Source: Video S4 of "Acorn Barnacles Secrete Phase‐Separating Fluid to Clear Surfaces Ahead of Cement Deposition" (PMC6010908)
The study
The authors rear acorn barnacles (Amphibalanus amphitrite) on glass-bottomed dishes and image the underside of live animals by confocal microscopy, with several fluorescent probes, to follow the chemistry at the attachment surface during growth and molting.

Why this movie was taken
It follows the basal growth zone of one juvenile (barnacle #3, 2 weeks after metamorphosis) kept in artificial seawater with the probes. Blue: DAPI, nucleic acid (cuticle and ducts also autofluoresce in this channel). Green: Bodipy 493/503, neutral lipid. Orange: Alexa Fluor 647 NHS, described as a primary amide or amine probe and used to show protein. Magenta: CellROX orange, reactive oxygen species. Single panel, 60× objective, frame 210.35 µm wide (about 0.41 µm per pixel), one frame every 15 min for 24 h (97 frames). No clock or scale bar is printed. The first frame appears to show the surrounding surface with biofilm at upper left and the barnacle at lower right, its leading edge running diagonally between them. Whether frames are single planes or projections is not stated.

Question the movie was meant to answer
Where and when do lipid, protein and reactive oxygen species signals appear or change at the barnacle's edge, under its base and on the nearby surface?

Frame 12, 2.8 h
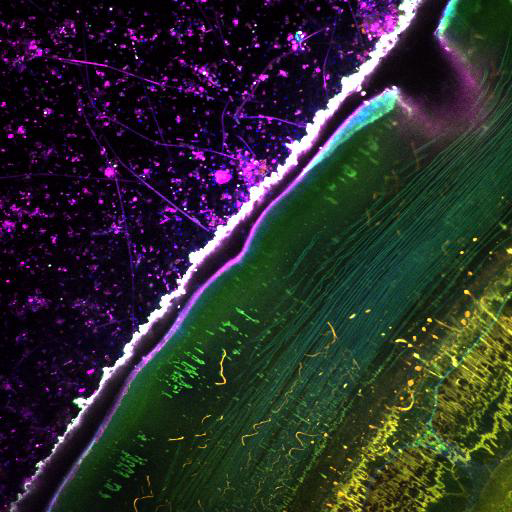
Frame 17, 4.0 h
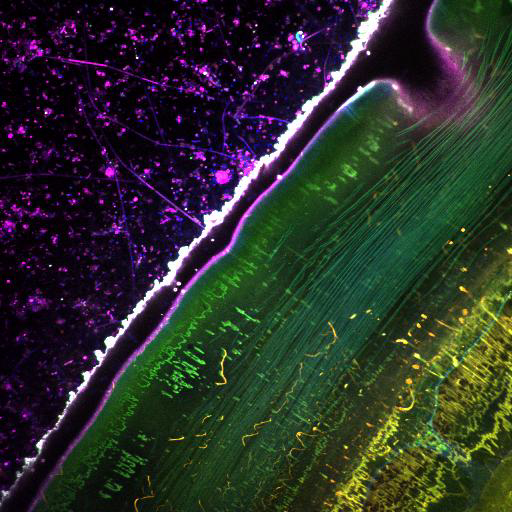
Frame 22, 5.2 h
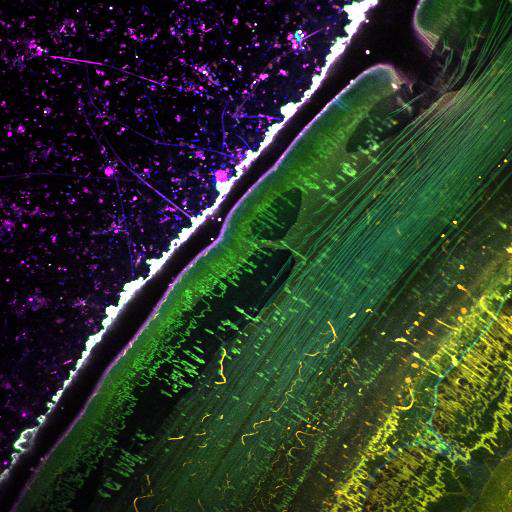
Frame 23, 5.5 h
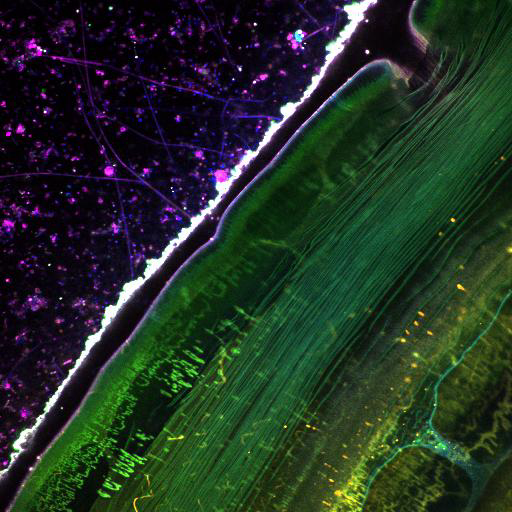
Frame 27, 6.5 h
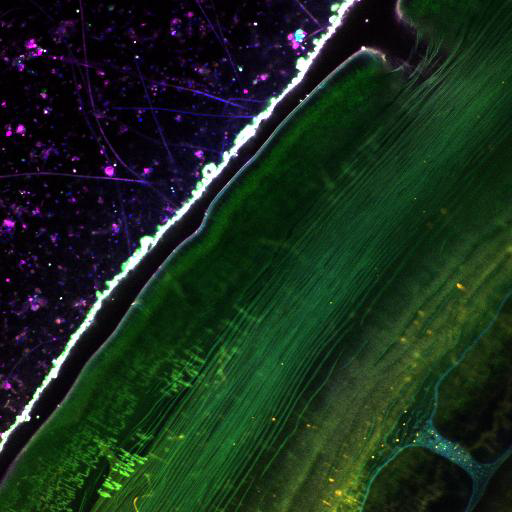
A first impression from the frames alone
Cuticle slides outward for about 21 h over an interface that stays fixed to the glass, then its lines fan apart as growth slows. Seen: striations and specks among them travel toward the rim, while Bodipy streaks, NHS threads, an unstained patch and a bonded droplet hold position. The bundle leaves the first deposit row by 13-14 h. Its lines are dense early and widely spaced by 20-24 h, when the lip has slowed to about 3 µm/h. Inference: the base widens by drawing out stored folds over a lubricated layer, so sliding and bonding coexist under one animal. Expansion may be limited by the fold supply.

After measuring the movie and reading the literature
Barnacle's folded skin stretches outward over fixed deposits
Under a growing barnacle, lines in the skin of the base slide toward the rim and spread apart for about 21 hours while spots and streaks at the glass stay put, and in this animal the spreading is under way well before growth slows.

What could not be tested comes first. This movie has no depth, no marker on the cuticle and no manipulation. It cannot show which layer carries each line, whether the interface is lubricated, or why growth slows. Stretch against rim speed was measured in one animal only.

A barnacle must widen its base while staying stuck, and here both processes show in the same pixels. Lines move to the rim throughout frames 12-97 and cross deposits whose tracks are flat. Bodipy bars, duct and biofilm shift by at most about 4 pixels; lines travel over 150. Drift is excluded.

The motion is a stretch. In frames 35-54 speed falls from 9.0 um/h at the front of the bundle to 2.5 at the rear, with the rim at 6.25. The front excess is only likely: my method picks the fastest point, and a line followed by eye moved near rim speed.

The reader's timing does not hold in this animal. The rim slows from about 6 to about 3.7 um/h, but the stretch rate is 0.085-0.106 per hour in five of five blocks, without rising late. Five of five virtual pairs separate at 0.074-0.082 per hour, up to 3.3-fold, though these reuse the same speed field and run 15-25% lower. Against this, counted spacing rises only from about 3 to 4 um. Dense early lines are near pixel resolution, so that count is inconclusive. The late open fan is best read as accumulated stretch.

Outward-moving lines appear in four of five other movies opened, from three animals, and cross fixed features in three (S2, S3, S5); S7 is not measurable. Stretch rates elsewhere are uneven: late S2 and late S5 are similar, but early S5 is about 0.04 and S3 falls to about 0.06 per hour. No constant rate is claimed.

In S5, the same animal, wide lines slow, then dense new folds appear and run fast. Fold supply and a molt rhythm fit this equally.

The source paper already reports the core: folds let the new cuticle stretch, the cuticle slips, and slip leaves lipid and protein on the glass. Its Z-sections supply the layer that this movie lacks. Figures 2, 3 and 4 and the supplement text were examined. What is left is a speed gradient and a rate in one animal; Burden 2014 was not opened and may hold more.

Verdict: sliding over a fixed interface is real and already in print; 'fans as growth slows' is not supported; lubrication and fold limitation remain conjecture.

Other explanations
1. Focus change alone makes the lines look wider. Against: fitted stretch rates are similar before and after frames 57-60 and tracks diverge continuously. For: the counted spacing change is small and could be partly focus. 10% for the divergence, higher for the appearance. 
2. Stage drift or whole-animal movement. Against: fixed objects move <=4 px while lines move over 150 px. <2%. 
3. A travelling optical or contraction wave without moving material. Against: lines persist for hours and rear lines stop and stay. No cuticle marker tracked. 5%. 
4. Aliasing of dense lines at 15 min, or choosing the fastest point, makes the front seem faster than the rim. Against aliasing: correlation mostly 0.7-0.9, other peaks weak and distant, though correlations at frame 20 are only 0.38-0.7. For: a hand-followed line is near rim speed. 35%, for the front excess only. 
5. Some moving lines belong to the molted cuticle. The sheet tearing at 4.8-5.2 h resembles the molted layer of Fig. 2m and the bundle continues after it tears. 15%. 
6. Growth slows with the molt cycle and not for lack of folds. Not separable here; at least as likely as fold limitation.

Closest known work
Nearest, opened: PMC6010908, the source: same slip, same stretching folds, same deposits left on the substratum. What is left: front-to-rear speed gradient, a stretch rate for one animal, and the finding that the opening does not wait for the rim to slow. 
PMC11293433, opened in passages: proteins and lipids transfer to the surface as the new cuticle expands; new cuticle extends up the shell and under the base. No kinematics. 
Burden 2012 (Langmuir) and Burden 2014 (Biofouling, PMC4159999): seen only as citations, not opened; they may contain rates. 
PMC4619306 and PMC8493200, opened in passages: different questions.

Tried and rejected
Phase correlation for deposit drift was captured by moving lines and gave a false 20 px jump; replaced by template matching. FFT spacing sat on its band limit; not used. Peak-count spacing probably misses dense early lines; reported as inconclusive. First strain fit mixed in the separate inner front after about frame 50 and fell to near zero; refitted on the contiguous bundle, at the cost of selecting for falling speed. Ridge speed for frames 84-97 in a check fails as the ridge leaves the window; a fixed transect was used. Automatic rim position in S2/S3/S5 jumps between bright bands, so stretch against rim speed could not be tested in other animals. The S1 velocity table was cut off; only its kymograph was used. The inner front moving outward in frames 45-90 was seen but not pursued.

